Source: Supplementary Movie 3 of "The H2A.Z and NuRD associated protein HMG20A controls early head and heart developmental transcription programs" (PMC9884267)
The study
The authors ask what HMG20A does in chromatin and in early development, using human cells, Xenopus embryos and mouse embryonic stem cells (mESCs). They made Hmg20a-depleted (DP) mESC clones by using CRISPR/Cas9 to insert a triple transcription terminator behind the first ATG of the gene.

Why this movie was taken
It is one of four live-cell movies, of wild type and DP clones #06, #26 and #48, at Day7.5 of a cardiomyocyte differentiation protocol. By order this should be clone #26; no label in the frames confirms it. Cells were grown as embryoid bodies in hanging drops, and each embryoid body was moved to a gelatin-coated well on Day6. Single greyscale transmitted-light view, 20x magnification; no fluorescent marker is mentioned. No clock or scale bar is visible, and the frame interval and duration are not given. Many frames in the file are repeats (about 108 distinct of 419).

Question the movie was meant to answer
What movement, if any, do the cells of this clone show at this stage of the protocol?

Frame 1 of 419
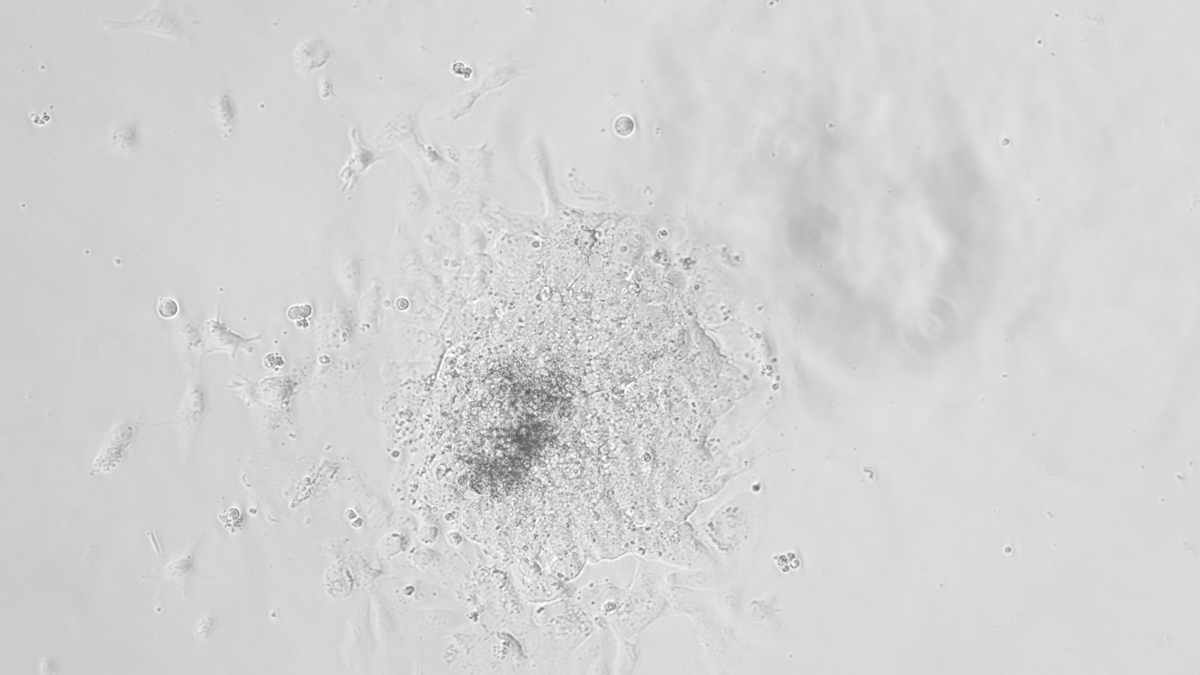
This is an embryoid body that began as a ball of mouse embryonic stem cells and has settled onto gelatin about a day and a half after transfer. Its cells have spread into a broad sheet, leaving a small core that is still several cells thick and so blocks more light. The sheet ends in scalloped, apparently taut edges, suggesting that its cells adhere and pull together. Around it, flat, spindle-shaped and branched single cells have probably crawled out of the aggregate, while small round bodies and grape-like clusters are probably detached or dying cells.

In this kind of protocol, some cells pass through mesoderm to become cardiomyocytes. Once sarcomeres, calcium handling and pacemaker currents are in place, calcium transients drive actomyosin shortening, and gap junctions let patches beat in rhythm, tugging on passive neighbours. That requires pluripotency genes to be shut off and cardiac genes opened, steps that a chromatin protein such as HMG20A could influence; this clone is depleted of it.

The test is whether any region shortens and relaxes repeatedly, as opposed to slow crawling or drifting debris. A single frame shows attachment and outgrowth, but neither contraction nor cardiac identity, since no sarcomeres or markers are visible.

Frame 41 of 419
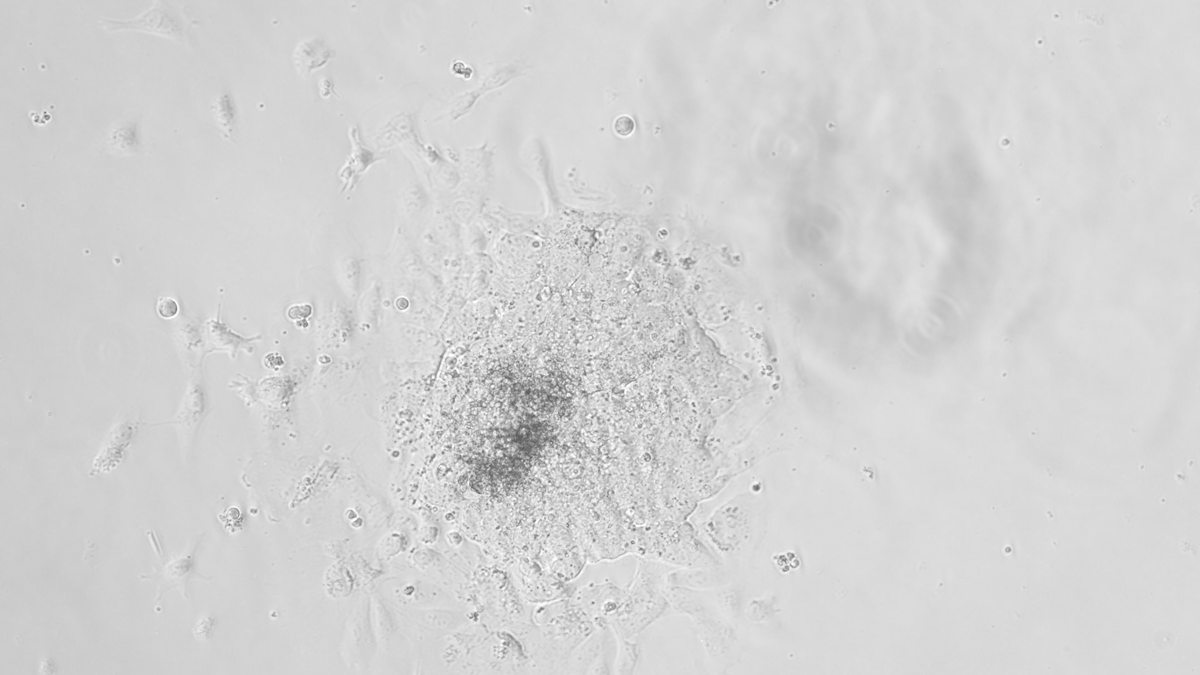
The embryoid body shows no visible contraction over this stretch. The dense core keeps its outline, the scalloped sheet edges stay put, and the spindle-shaped and branched cells around it neither get tugged nor change shape. If a coupled patch of cardiomyocytes were shortening, the sheet should transmit the pull to passive neighbours and the core or margin would shift and spring back; neither does.

The outlying cells also make no measurable progress, which suggests the interval is short compared with crawling, probably seconds rather than hours. Their stillness therefore does not mean they are immobile or dead, and the steady tension implied by the taut edges can persist without movement.

This is only an early part of the recording, with few distinct images and an unknown frame interval. Slow, infrequent or very local beats could still have been missed, and quiescence alone cannot tell whether cells failed to become cardiac or are cardiac but not yet beating.

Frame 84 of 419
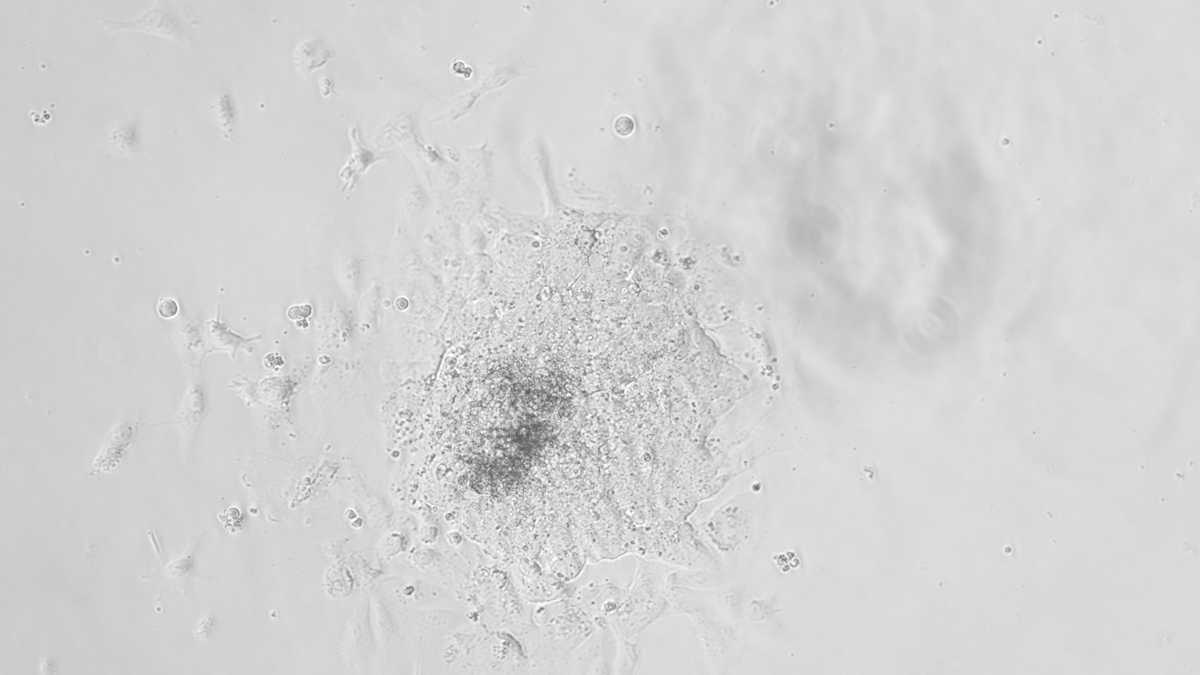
The embryoid body remains mechanically quiet. The thick core, the sheet's scalloped margin and the neighbouring spindle-shaped and branched cells hold their positions and shapes throughout, with no shortening followed by recoil. This strengthens the earlier reading: a sizeable coupled patch of beating cardiomyocytes would be caught part-way through a contraction at some of these moments, unless its beats were rare or very brief.

Some loosely attached bodies do move, but only by slow creep. A tailed doublet beside a fan-shaped cell has shifted by about an eighth of its length since frame 1, and small specks and grape-like clusters shift less, mostly in the same general direction. They move while the attached cells stay still and they do not spring back, so slow flow in the medium is a more likely cause than tissue pulling. Other round cells stay put, so they are probably held more firmly.

The stillness of the tissue reports only a lack of visible force output. Cells without sarcomeres, cardiac cells whose calcium transients have not begun, and a few weakly contracting cells hidden in the thick core would look alike here, so it cannot show at which step HMG20A depletion might act.

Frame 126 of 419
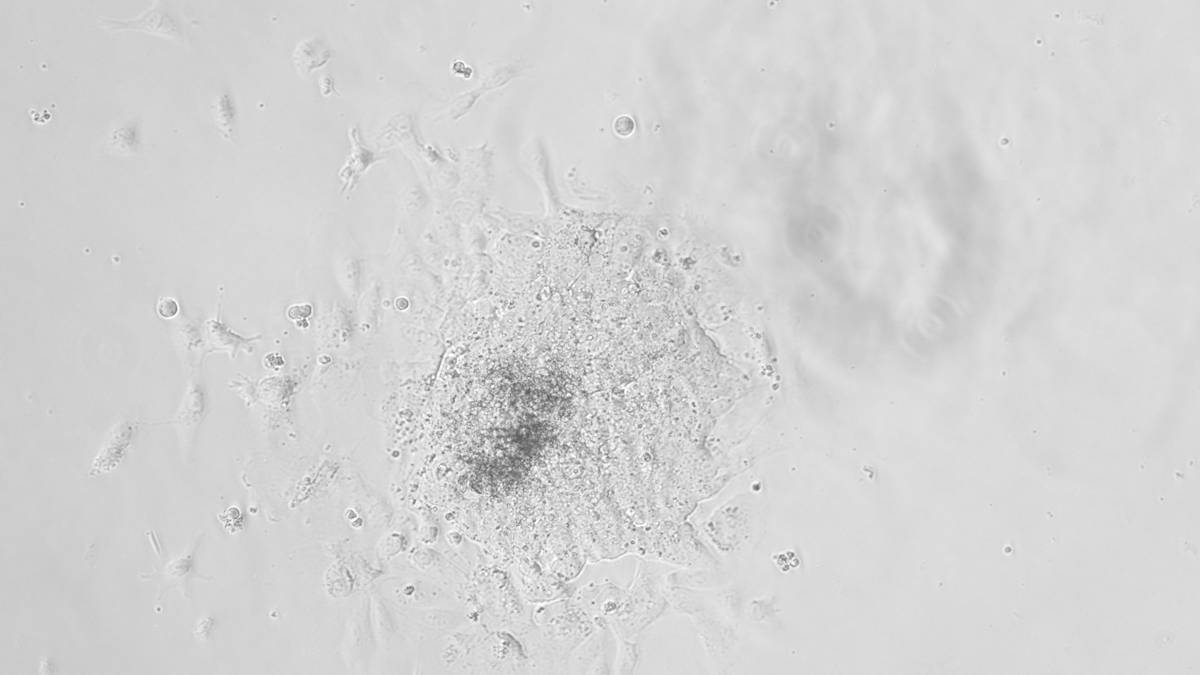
The embryoid body still generates no visible beat. The thick core is where weak contractions could most easily have been missed, yet its granular pattern and the round cells along its edge keep the same spacing, with no local pinching or recoil. That makes a sizeable beating patch there less likely, although a few cells deep in the core could still twitch without moving the layers that can be seen.

The sheet's scalloped edge next to the core also stays put. Its cells probably keep a steady actomyosin tension balanced by adhesion to gelatin and to each other, which needs no cardiac excitation. In the study's wild-type movie of the same stage, each of two embryoid bodies has shortened three times over a comparable number of frames. The lack of rhythmic shortening here therefore fits an HMG20A-depleted clone with delayed or failed cardiac maturation, but this movie alone cannot assign the cause, because single embryoid bodies vary.

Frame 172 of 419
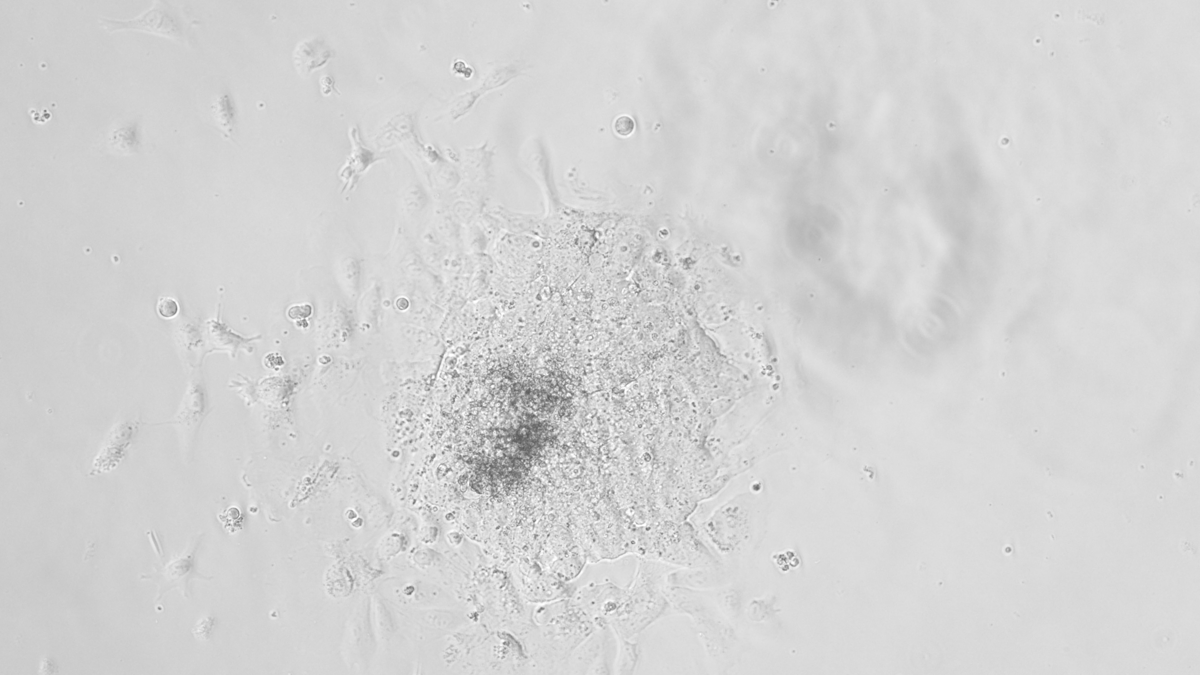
The embryoid body again shows no contraction. The thick core, the sheet around it and the outlying branched cells keep the same shapes and spacing, and no region pulls in and recoils. The only movement is a slow creep of loose specks and weakly attached bodies: the tailed doublet beside the fan-shaped cell has now shifted by about a fifth of its length since the start. The attached cells next to it stay still and it never returns, so the tissue is probably not pulling it; slow flow in the medium is more likely.

About two-fifths of the recording has now passed without a beat, which makes regular beating of a sizeable patch less likely, though the many repeated frames add less evidence than their number suggests. The cells still adhere and hold their spread shapes, so general detachment or collapse does not explain the quiet. The cells may lack a working contractile apparatus, or the pacemaker and calcium activity to drive it, or they may be between rare early beats; the images cannot separate these.

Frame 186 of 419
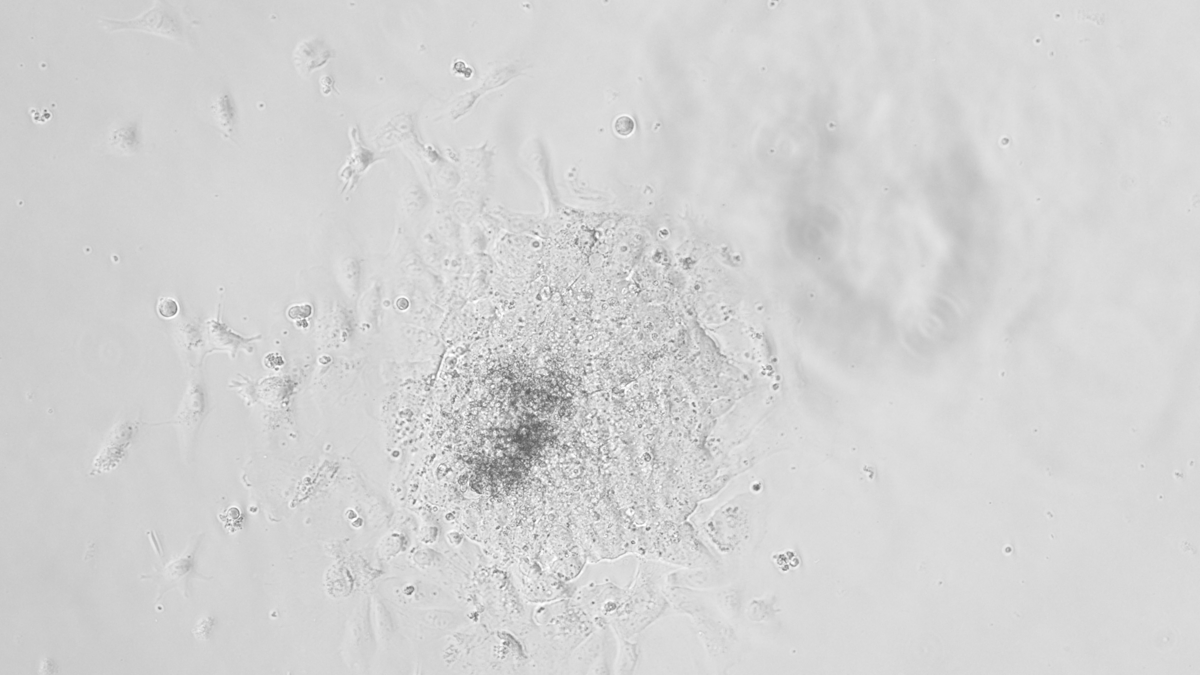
The embryoid body stays at rest over this short stretch. Its thick core, the sheet's scalloped edge and the outlying branched cells keep their shapes and spacing, and no part shortens and recoils. The blurred shadow beside the sheet is equally steady, so whatever lies out of focus there gives no sign of movement either. Only tiny loose specks shift slightly, as material free in the medium would.

The interval holds only a handful of distinct images, so it adds a little to the case against regular beating and does not rule out a long pause between beats. The spindle-shaped and branched cells keep their extensions, as expected if adhesions and the cytoskeleton are still holding them spread. That supports a culture that is attached but not visibly beating, without showing whether cardiac cells are absent or present but silent.

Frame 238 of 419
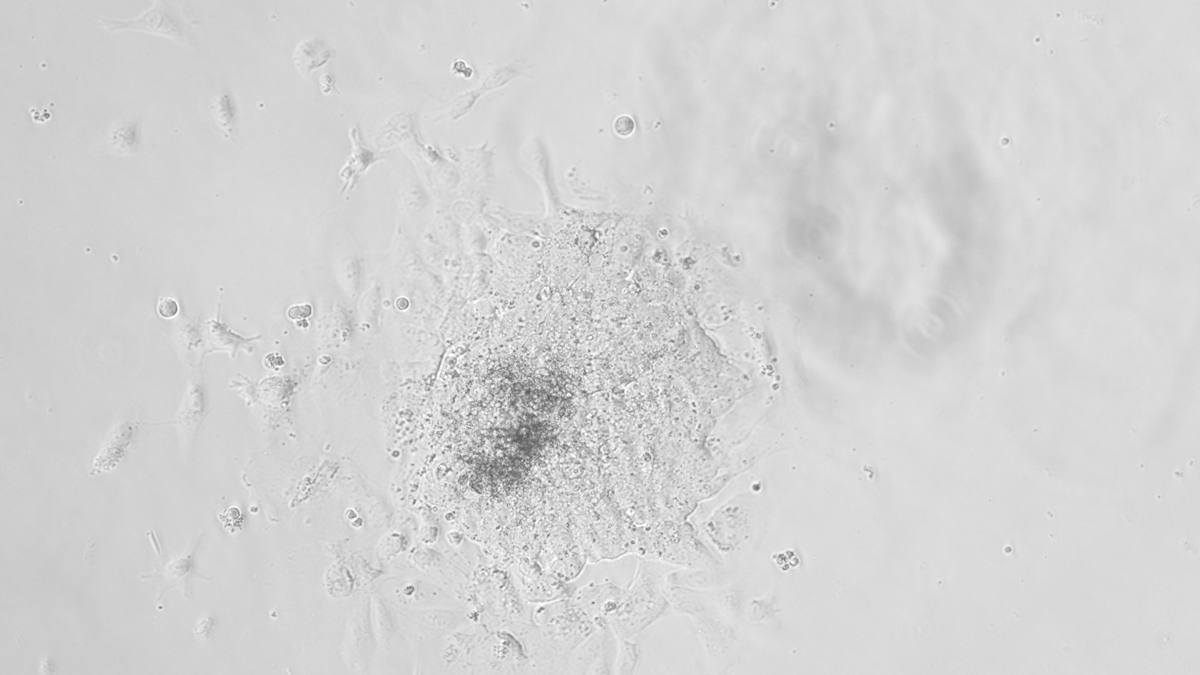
The embryoid body still does not beat, and more than half of the recording has now passed. The thick core and the cells along its margin keep the same spacing, and the thin strands and single cells just outside the sheet are neither drawn in nor released. The core's grain changes no more than image noise and a very slight drift shared by the whole field would allow, so nothing there reports shortening cells.

Each further quiet stretch counts mainly against regular beating. Mouse embryoid bodies made from hanging drops in other work first beat at about day 7, at a rate comparable to the roughly 30 beats per minute of the earliest embryonic heart (PMC5059139). In this study's wild-type movie each embryoid body shortens about every 40 to 50 frames, so a patch pacing like that should have beaten several times by now if both movies were captured at a similar rate. The stillness fits cells that have not built up enough coordinated contractile activity to move the tissue, whether or not some have begun to turn on cardiac genes.

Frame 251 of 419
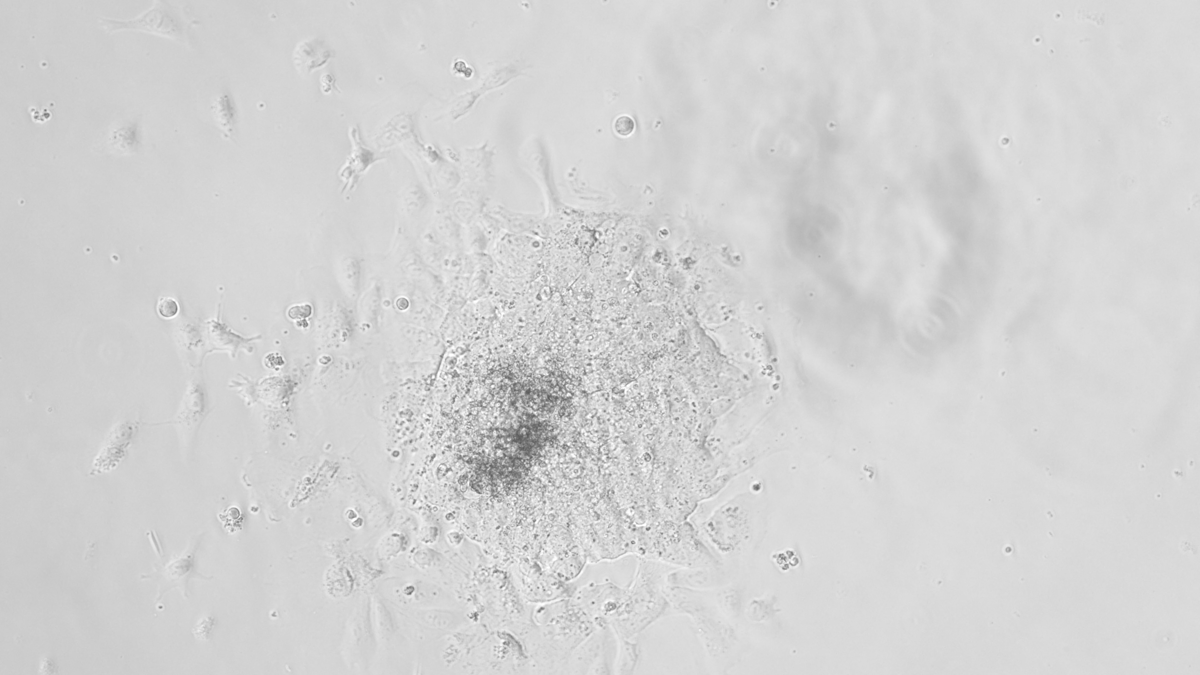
The embryoid body stays mechanically quiet over this short stretch. In the thinner sheet between the core and the margin facing the out-of-focus shadow, the small granules and round cells keep their spacing, and the folded edge there neither tightens nor slackens. This is where a small beating patch would be easiest to see, because the layer is thin enough to show individual grains moving, so the quiet there is stronger evidence than in the dense core.

The interval holds only a few distinct images, so it adds little against rare beats. The sheet's cells are probably still bearing a steady tension through their adhesions, without the rapid rise and fall in force that cardiac calcium transients would drive. Whether HMG20A depletion kept these cells from a cardiac fate or only delayed their beating remains open.

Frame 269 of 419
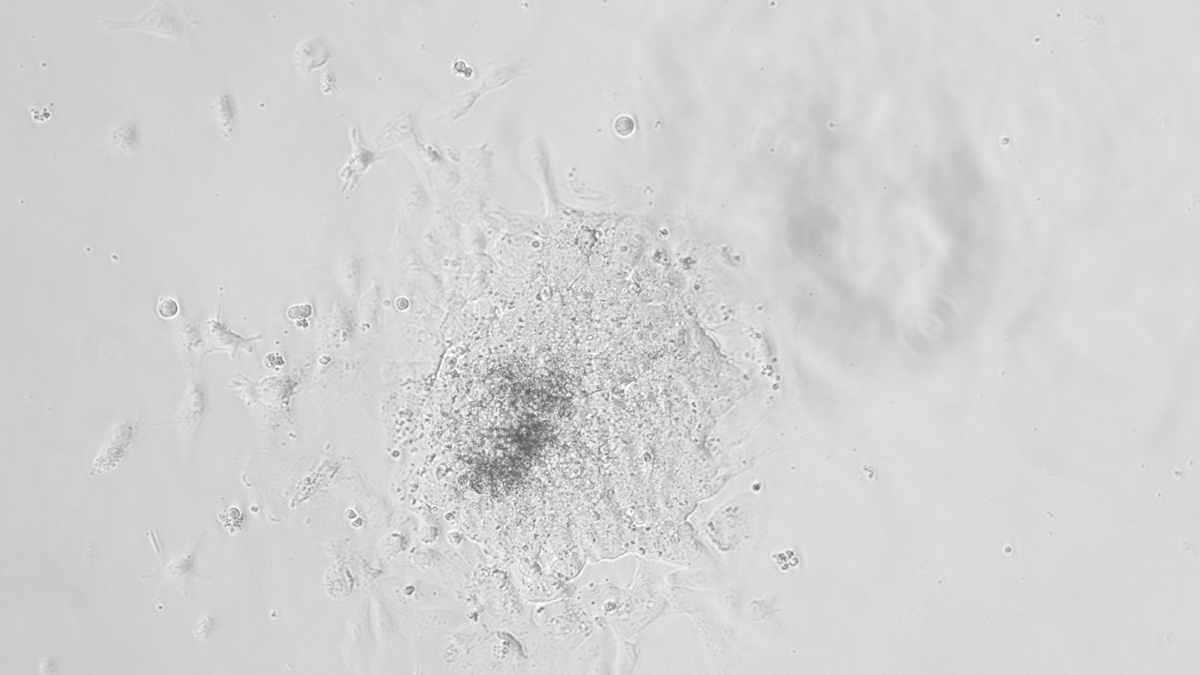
The embryoid body shows no contraction over this short interval. At the margin facing the out-of-focus shadow, the folded sheet edge, the thin cell layer stretched beyond it and the small round cells at its rim keep their spacing. That thin layer has little bulk to resist a pull, so a beat in the adjoining sheet would probably tug it and jostle the round cells.

With few distinct images here, the interval could fall between two beats: around the onset of beating, embryoid bodies in other work contract only about once every two seconds (PMC5059139), and the wild-type movie shows rests longer than this interval. Taken alone, this stretch adds little; its weight comes from joining an unbroken run of quiet. The cells are probably still holding static tension through their adhesions, and whether any have begun a cardiac programme remains invisible.

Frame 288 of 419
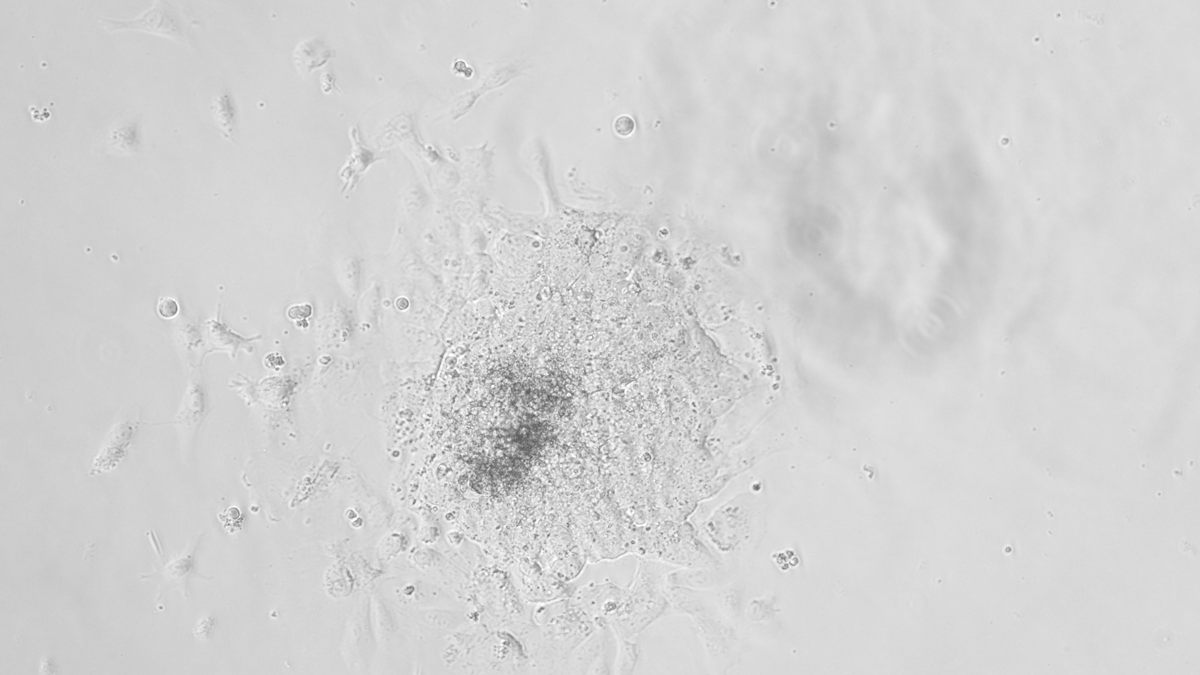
The embryoid body remains at rest over this interval: the thick core, scalloped sheet and outlying spindle-shaped and branched cells keep their shapes and spacing, with no shortening or recoil. What moves is loose material. Specks shift slightly, and the tailed doublet has crept by about a third of its length since the start while the fan-shaped cell beside it stays fixed, so this is probably passive drift and gives no sign of force from the tissue.

The quiet extends to the separate outlying cells, which have no sheet to hold them back, so an isolated beating cell among them would probably show itself by twitching. Embryoid body outgrowths in other work often include non-cardiac mesenchymal or endoderm-like cells, and these may be such cells, but shape alone cannot identify them. Over two-thirds of the recording has now passed without a visible beat, which still leaves rare beats and silent cardiac precursors possible.

